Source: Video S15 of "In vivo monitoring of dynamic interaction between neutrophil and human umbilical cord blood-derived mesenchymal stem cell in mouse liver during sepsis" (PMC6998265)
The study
The authors inject mice intravenously with mesenchymal stem cells from human umbilical cord blood (hUCB-MSCs), give bacterial lipopolysaccharide (LPS) intraperitoneally 24 h later to model sepsis, and image the liver of living, anaesthetised mice by two-photon microscopy.

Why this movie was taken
It is the lower-dose half (0.5 mg/kg LPS) of a preliminary comparison with 25 mg/kg, both with hUCB-MSCs and described as 24 h after LPS. The mouse is LysM-GFP+/−; green is the GFP of neutrophils. Red is CellTracker CMTPX, the dye loaded into the hUCB-MSCs before injection. Single panel, 512 × 512 pixels. The methods give one image every 60 s, with 1 µm steps at a depth of 40 µm; the printed clock runs from 00:00:00 to 00:41:00 (41 min). Scale bar 30 µm.

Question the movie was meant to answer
At this LPS dose, how many neutrophils are in the field, and how do they and the labelled human cells behave over time?

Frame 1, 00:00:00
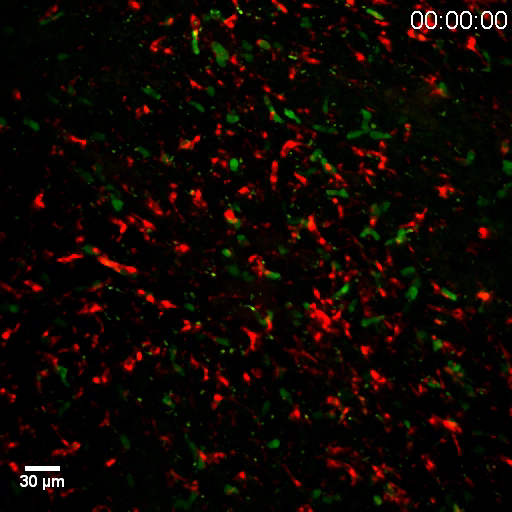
This is the sinusoidal bed of a living mouse liver, where blood percolates between hepatocyte plates through capillaries barely wider than a leukocyte. Kupffer cells line these channels and clear particles from the blood. In other work, LPS acting through TLR4 activates Kupffer and endothelial cells, and neutrophils then lodge in the sinusoids, partly through CD44 binding hyaluronan. The movie asks how many neutrophils remain 24 h after a low LPS dose, and whether they crawl, stay put or engage the human cells.

Neutrophils are already numerous, on the order of a hundred GFP-positive cells scattered singly or in small groups without large swarms. Many are rods or bent shapes up to about 20 µm long and several µm wide, as expected of cells moulded by sinusoids or polarised for crawling; others are rounded. One frame cannot show which are moving.

CMTPX is widespread, but mostly in irregular, branched or beaded pieces, many smaller than an intact MSC. Some are probably MSC fragments, or dye taken up by Kupffer cells, so they cannot be counted as living human cells. Several neutrophils abut or overlap CMTPX, which could mean contact, uptake or chance superposition in depth. The tiny signals visible in both channels are probably autofluorescent granules.

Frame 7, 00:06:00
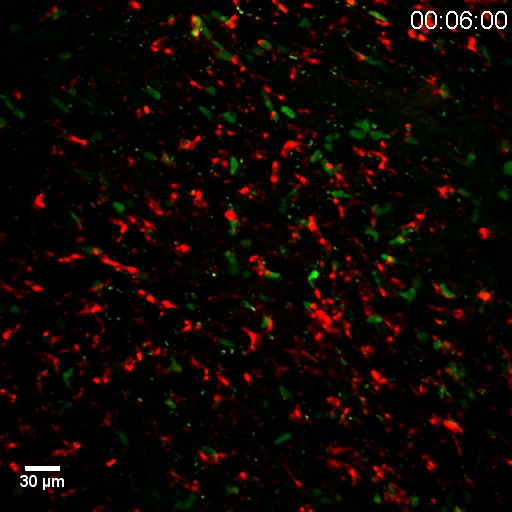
Over these six minutes the neutrophils behave as a patrolling population: many change shape and slide along the sinusoids while others hold their place, and their overall number stays roughly the same. The clearest traveller starts beside the largest CMTPX cluster, slips along its edge and comes out the other side with a bright, rounded front and a narrow tail. Its path is about 40 µm, or 7 µm/min, a crawling pace far slower than blood flow, and it passes the human-cell material without stopping. Its brightening may simply be a rounded cell coming into the focal plane.

Elsewhere, a rounded neutrophil elongates without leaving its spot, and several remain pressed against CMTPX pieces, so contact may be lasting for some cells and brief for others. In a loose group of neutrophils away from the cluster, three cells change shape and stay, while one at the margin briefly joins them end to end and then turns off and crawls away. The group recruits no swarm.

Most CMTPX pieces barely move, as expected of trapped cells or fragments, or of dye held in resident Kupffer cells. At the end of an elongated CMTPX strand, however, a small particle and a dim GFP signal shift together by several µm.

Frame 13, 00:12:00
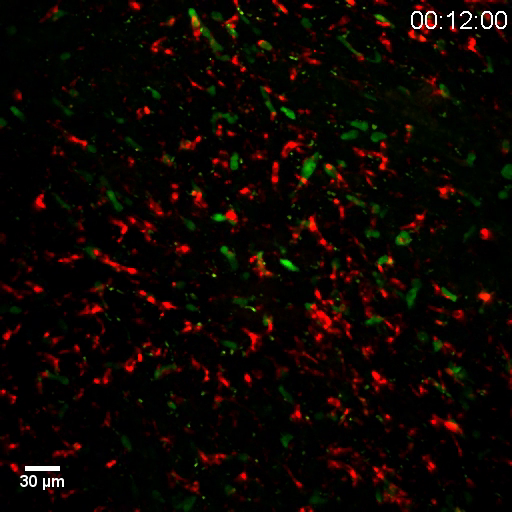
The neutrophils keep patrolling, and one GFP-positive cell now appears to haul human-cell material with it. A dim cell leaves the end of the elongated CMTPX strand and crawls about 35 µm in five minutes, and a small CMTPX particle follows at its rear, never more than about 8 µm from the middle of the cell. Joint movement favours attachment or uptake over chance overlap in depth. In bone marrow, LysM-GFP cells engulf dyed human MSC fragments and move off with them; a dim carrier there was thought to be a monocyte, which also expresses LysM [PMC3625565], so this one need not be a neutrophil.

The bright traveller stays almost in place for about two minutes, folding on itself, then turns and crawls away from the large cluster. It stretches briefly into two lobes, probably squeezing through a bend, and compacts again, covering about 25 µm.

At a stationary CMTPX piece between the cluster and the loose group, at least two neutrophils, one of them the cell that left the group, meet as one broad GFP-positive body, probably overlapping cells. At a compact CMTPX body, a neutrophil shifts from one flank to another and stays, while a thin, dim sliver of GFP comes and goes on the opposite flank. Another neutrophil rounds up with a spot of mixed signal inside its outline, suggesting wrapping or uptake, though depth overlap could look the same.

The loose group spreads slightly apart, and no swarm forms.

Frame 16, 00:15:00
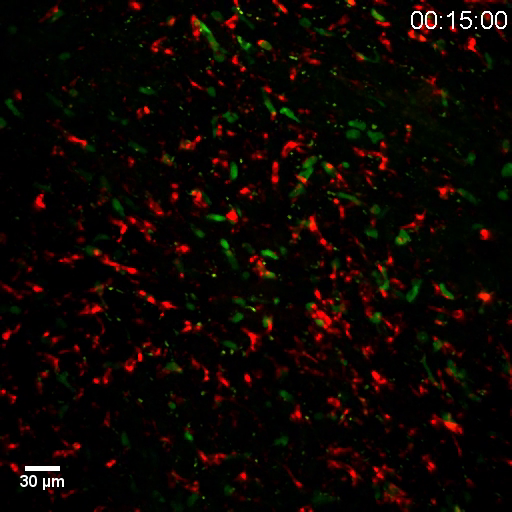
The neutrophils keep crawling, and their contacts with CMTPX material diverge: some hold while others loosen. The traveller covers about 20 µm in three minutes, but each step is shorter than the last, and it slows and dims as it reaches the upper edge of another, smaller CMTPX piece. This could be adhesion there, a tight stretch of sinusoid or a slight change in depth. A second GFP signal lies along that same piece and shifts from one end of it to the other, so the piece probably already has a neutrophil on it.

The cell with the CMTPX particle turns sharply and heads off along a new line. Its GFP again moves ahead and the particle again falls in behind, as expected of cargo held at the rear of a polarised cell.

The broad GFP-positive body draws out and resolves into segments on both sides of its CMTPX piece. That supports overlapping neutrophils, at least one probably squeezing past the obstruction. The neutrophil at the compact CMTPX body lengthens but keeps its tip against it, so it can remodel without detaching. The suspected wrapping cell keeps its mixed spot, so uptake and overlap remain equally possible there.

The loose group changes shape but stays together, and still no swarm forms.

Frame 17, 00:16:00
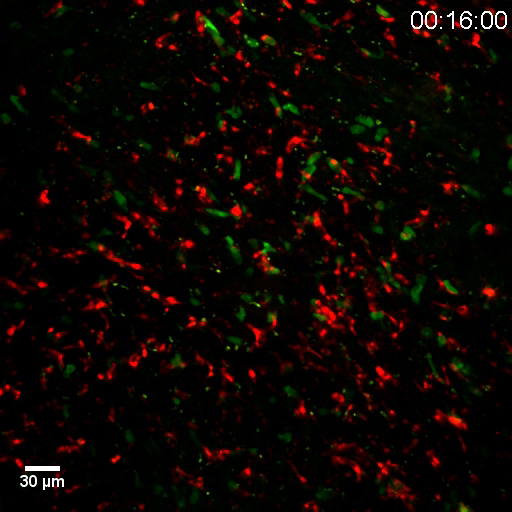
In this minute some neutrophils probe the CMTPX material while others begin to let go. The bright neutrophil above the smaller CMTPX piece, probably the traveller, changes from a smooth oval to a branched shape with several blunt projections, and its body shifts about 5 µm toward the piece. It has probably lost its single leading edge and is sending actin-driven pseudopods in competing directions, as neutrophils do before turning or while exploring a surface; a branching sinusoid could also mould this shape.

At the piece where two neutrophils met, the lower GFP-positive segment becomes a slim rod about 20 µm long, angled away from the CMTPX, while the upper segment stays. This strengthens the case for separate cells.

The neutrophil at the compact CMTPX body thins and lengthens, and its tip now seems to part from the body by 2–3 µm, so that contact may be loosening. The particle-bearing cell crawls on another 5 µm with its cargo behind it. The suspected wrapping cell keeps its mixed spot. The whole field jumps about 5 µm in this one step, perhaps with a slight change in depth, so only movement relative to neighbours counts as crawling.

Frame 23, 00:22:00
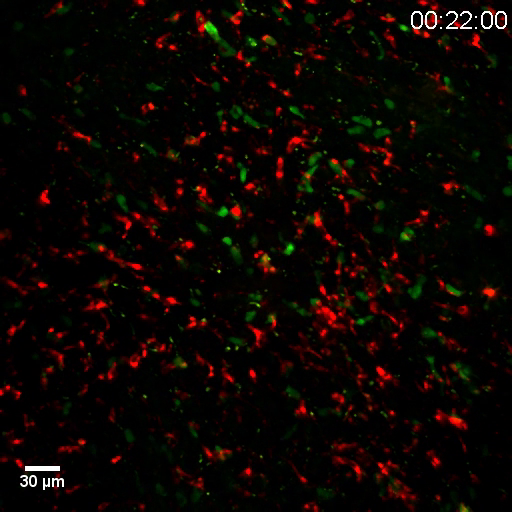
The neutrophils combine persistent local probing with sudden departures, and one GFP-positive cell goes on moving human-cell material. The particle-bearing cell crawls up to a rounded CMTPX body, reaches it at about 20:00, then reverses. Its GFP takes the lead in the new direction and the particle is again at the rear, so cell and cargo reverse as a unit.

The bright cell at the smaller CMTPX piece reshapes along its upper edge for about four minutes. It then divides into two lobes and, a minute later, lies nearly 20 µm away as one compact body, beside a dimmer neighbour that was already there. This looks like a cell pushing its contents past a constriction or an adhesive site, with actomyosin contraction probably pulling in the rear.

Another neutrophil slides past its CMTPX piece, leaves it and crawls roughly 35 µm along a curved path, about 6 µm/min, ending near a ring-shaped neutrophil. At the compact CMTPX body the neutrophil draws back by about 5–6 µm, and a second, dimmer one meets it there tip to tip. By 22:00 one rounded cell is back against the body, but which of the two returned is unclear. That contact is therefore broken and renewed.

The slim rod stretches to about 30 µm at 18:00, then shortens back into a wedge beside its CMTPX piece. The suspected wrapping cell keeps its mixed spot, and still no swarm forms.

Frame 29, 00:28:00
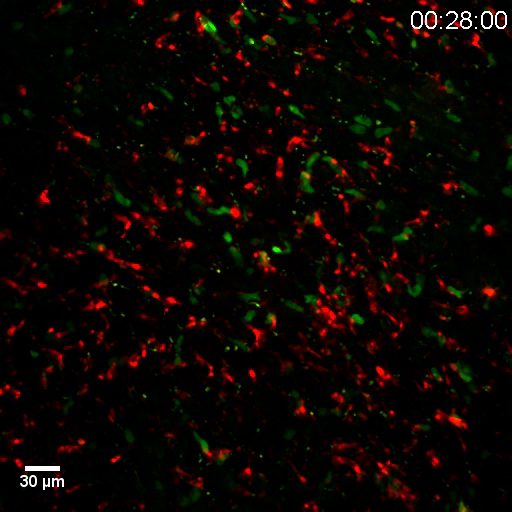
The neutrophils keep returning to the same CMTPX material, so the pattern is now local searching rather than one-way passage. The bright cell that moved off the smaller piece stays rounded for about three minutes. It then reverses, stretches into two lobes joined by a narrow waist, and brings its bright lobe about 15–20 µm back, almost to the piece. Its earlier departure was therefore temporary. Its other lobe lies against the dim neighbour, so part of that outline may belong to the other cell. The repeated two-lobed shape fits squeezing through the same narrow spot, though an adhesion site could also hold the waist.

The particle-bearing cell retraces its path, covering nearly 30 µm in five minutes with the CMTPX at its rear, then slows and begins to turn. This is searching too, with cargo aboard.

The neutrophil at the compact CMTPX body lengthens away to about 20 µm, shortens against it, then extends again. One end stays in contact throughout, probably adherent while the other probes.

Near a V-shaped CMTPX piece, a dim neutrophil brightens and elongates until its tip reaches one arm, a renewed contact unless focus merely revealed it. The suspected wrapping cell stretches while its mixed spot persists, leaving uptake unresolved there. The loose group holds together, without a swarm.

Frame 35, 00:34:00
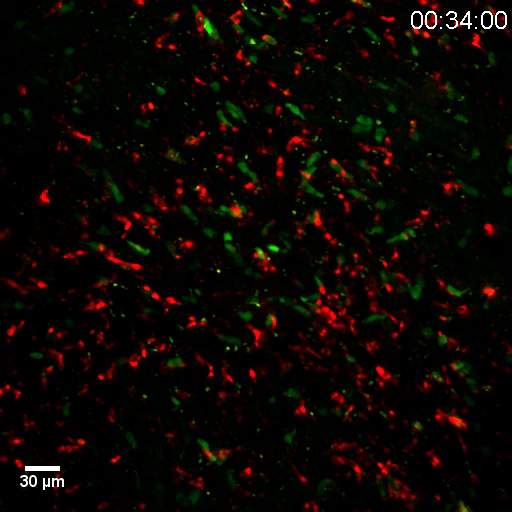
The neutrophils now mostly renew existing contacts, and one new cell settles in. A bright neutrophil appears within a minute beside the elongated CMTPX strand, stays rounded for about two minutes, then stretches to roughly 15–20 µm along the sinusoid. That sequence would fit arrest from flow followed by polarisation for crawling, but a cell rising into focus would look the same.

The particle-bearing cell completes its turn and crawls about 30 µm back toward the rounded CMTPX body, its GFP leading and the particle behind once more. It has now kept its cargo through two full reversals, which makes chance overlap in depth unlikely, though the particle could be stuck to its surface rather than inside.

The neutrophil at the compact CMTPX body shortens against it. GFP spreads over the lower side of the body, and the thin sliver on the far flank thickens and roughly doubles in brightness. Either the neutrophil has spread around the body or a second one has moved closer. At the V-shaped piece, the neutrophil draws in its rear and advances along one arm, which strengthens the case for real contact.

The bright cell at the smaller piece gathers its trailing lobe into one body, so its return lasts; the dim hook left beside it is the neighbouring cell. The suspected wrapping cell elongates to about 25 µm on either side of its fixed mixed spot. The loose group tightens slightly, with no influx or swarm.

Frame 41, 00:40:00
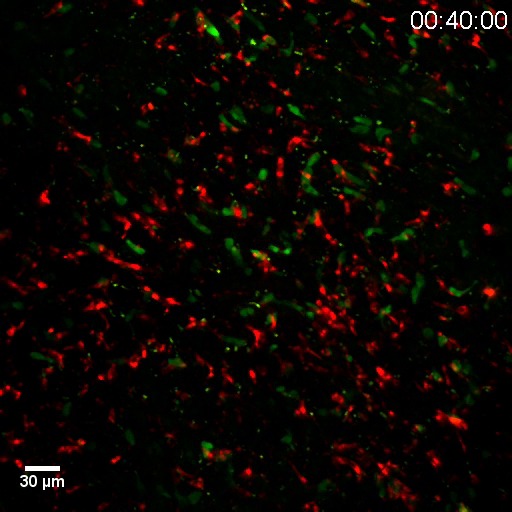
The neutrophils mostly reshape and search near where they already were, their overall number changes little, and a second GFP-positive cell appears to carry CMTPX. It emerges from beside a large bright neutrophil and crawls about 15 µm, with GFP at its front and an elongated CMTPX fragment behind. The first carrier passes the rounded CMTPX body at about 36:00 and is lost from view, probably by leaving the focal plane.

A bent neutrophil about 20 µm long pushes its front past a small CMTPX bead. A lobe swells on the other side while the old body empties, and within three minutes the cell is a compact ball about 15 µm away. It then stays rounded for another three minutes. It has probably squeezed through a narrow stretch and paused, with actomyosin contraction driving its contents forward.

The bright cell at the smaller CMTPX piece sends out a thin extension away from the piece, and its contents spread along it into two lobes, repeating its earlier squeezing shape. At the V-shaped piece, the neutrophil that had advanced along one arm withdraws to its end and rounds up, still in contact.

GFP persists on both flanks of the compact CMTPX body, whether one cell or two. The recent arrival remains elongated beside its strand, the suspected wrapping cell keeps its mixed spot, and the loose group only rearranges, without a swarm.

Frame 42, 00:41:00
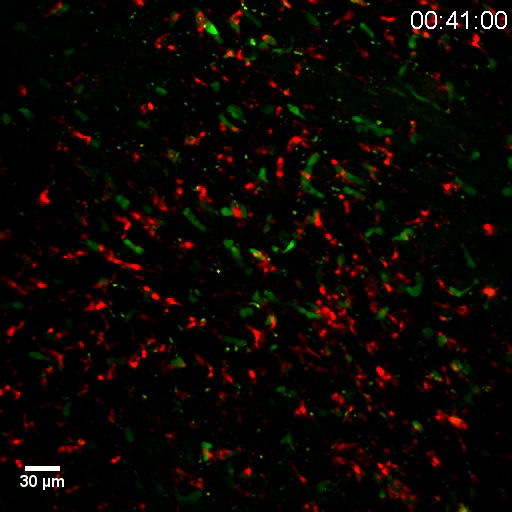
The neutrophils are still remodelling in the final minute, so the pauses were rests rather than permanent arrest. The ball-shaped cell pushes out a short foot and becomes a wedge, probably regaining polarity. The bright cell at the smaller CMTPX piece gathers most of its GFP into a pointed far lobe, leaving a small trailing one, so it is probably pulling away again. In the loose group, three neutrophils that looked separate form a chain about 35 µm long; they may be touching in one sinusoid or overlapping in depth, but no influx follows.

The second carrier rounds up, and its CMTPX and GFP now coincide in one compact body, as expected of a cell rounding around its cargo, although a fragment lying over the cell could look the same. GFP remains on both flanks of the compact CMTPX body, and most other CMTPX stays put.

Over 41 minutes, neutrophil numbers stayed roughly steady, with local crawling, repeated probing and both brief and renewed contacts, but no swarm. Two GFP-positive cells moved with CMTPX particles, the first for about half an hour, so some human-cell material was attached to or inside host cells. Which of these applies was not resolved, and this movie alone cannot attribute the behaviour to the LPS dose or the human cells.

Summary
Liver sinusoids hold neutrophils in narrow channels, where they can adhere, deform and crawl. In other work, LPS promotes this lodging, and blocking CD44–hyaluronan binding cuts adherent neutrophils by 50–70% [PMC4330908]. Roughly a hundred GFP-positive cells were present at 00:00, and their number stayed about the same to 41:00. The clearest traveller crawled at about 7 µm/min up to 06:00, then slowed near a smaller CMTPX piece around 15:00. A bright cell, probably the same one, left that piece by 22:00, returned by 28:00, and was probably pulling away again at 41:00. At a compact CMTPX body, a neutrophil was in contact at 12:00, drew back 5–6 µm around 17:00–20:00, and one was against it again from 22:00; a dim sliver on the far flank, seen intermittently from 07:00, brightened after 32:00. Most CMTPX pieces stayed put, but one particle travelled with a dim GFP-positive cell from about 07:00 to 35:00, through turns and reversals, and a second fragment did so from 36:00 to 41:00. No swarm formed.

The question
The movie answers this partly. About 70–85 separate GFP-positive bodies can be counted at any time, and those overlapping CMTPX bring the estimate to about a hundred in a field roughly 440 µm wide. They crawl, pause, reverse and reshape; contacts with CMTPX are brief in some places and repeatedly renewed in others. The labelled material is mostly fragmented and stationary, so the movie cannot show how living human cells behave, but it does show host cells moving some of it. Fewer large GFP bodies lie in the paper's movie of MSCs without LPS (about 15–25, against about 40 here by the same measure), and numbers are of the same order at 25 mg/kg. These are single fields with different image settings, so neither dose nor treatment effects can be concluded.

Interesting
1. A dim GFP-positive cell carries a small CMTPX particle along about 150 µm of path, at about 5–6 µm/min, and the particle is at its rear after each turn. I am fairly confident that they are physically joined, and unsure whether the particle is inside or stuck outside. In bone marrow, LysM-GFP cells engulf MSC fragments and carry them away, and a dim carrier there was probably a monocyte [PMC3625565]. Ly6G and monocyte labels with three-dimensional membrane imaging would tell.

2. Most CMTPX sits in immobile, branched or beaded pieces, as it also does in the movie without LPS. Kupffer cells may hold MSC debris, or fragments may be lodged in sinusoids. In another mouse study, label reached the liver by 24 h but no viable MSCs were recovered there [PMC3458305]. I am moderately confident that many pieces are not intact MSCs. F4/80 with a human-specific marker and a viability reporter would test this.

3. The bright cell near the smaller CMTPX piece becomes two-lobed at about 21:00, 27:00 and 40:00, suggesting a narrow passage or an adhesive site, although a dim neighbour overlaps part of the outline. Confidence is moderate for the repeated shape, low for the cause. A plasma dye would map the channel, a nuclear dye would show squeezing, and CD44 blockade would test adhesion.

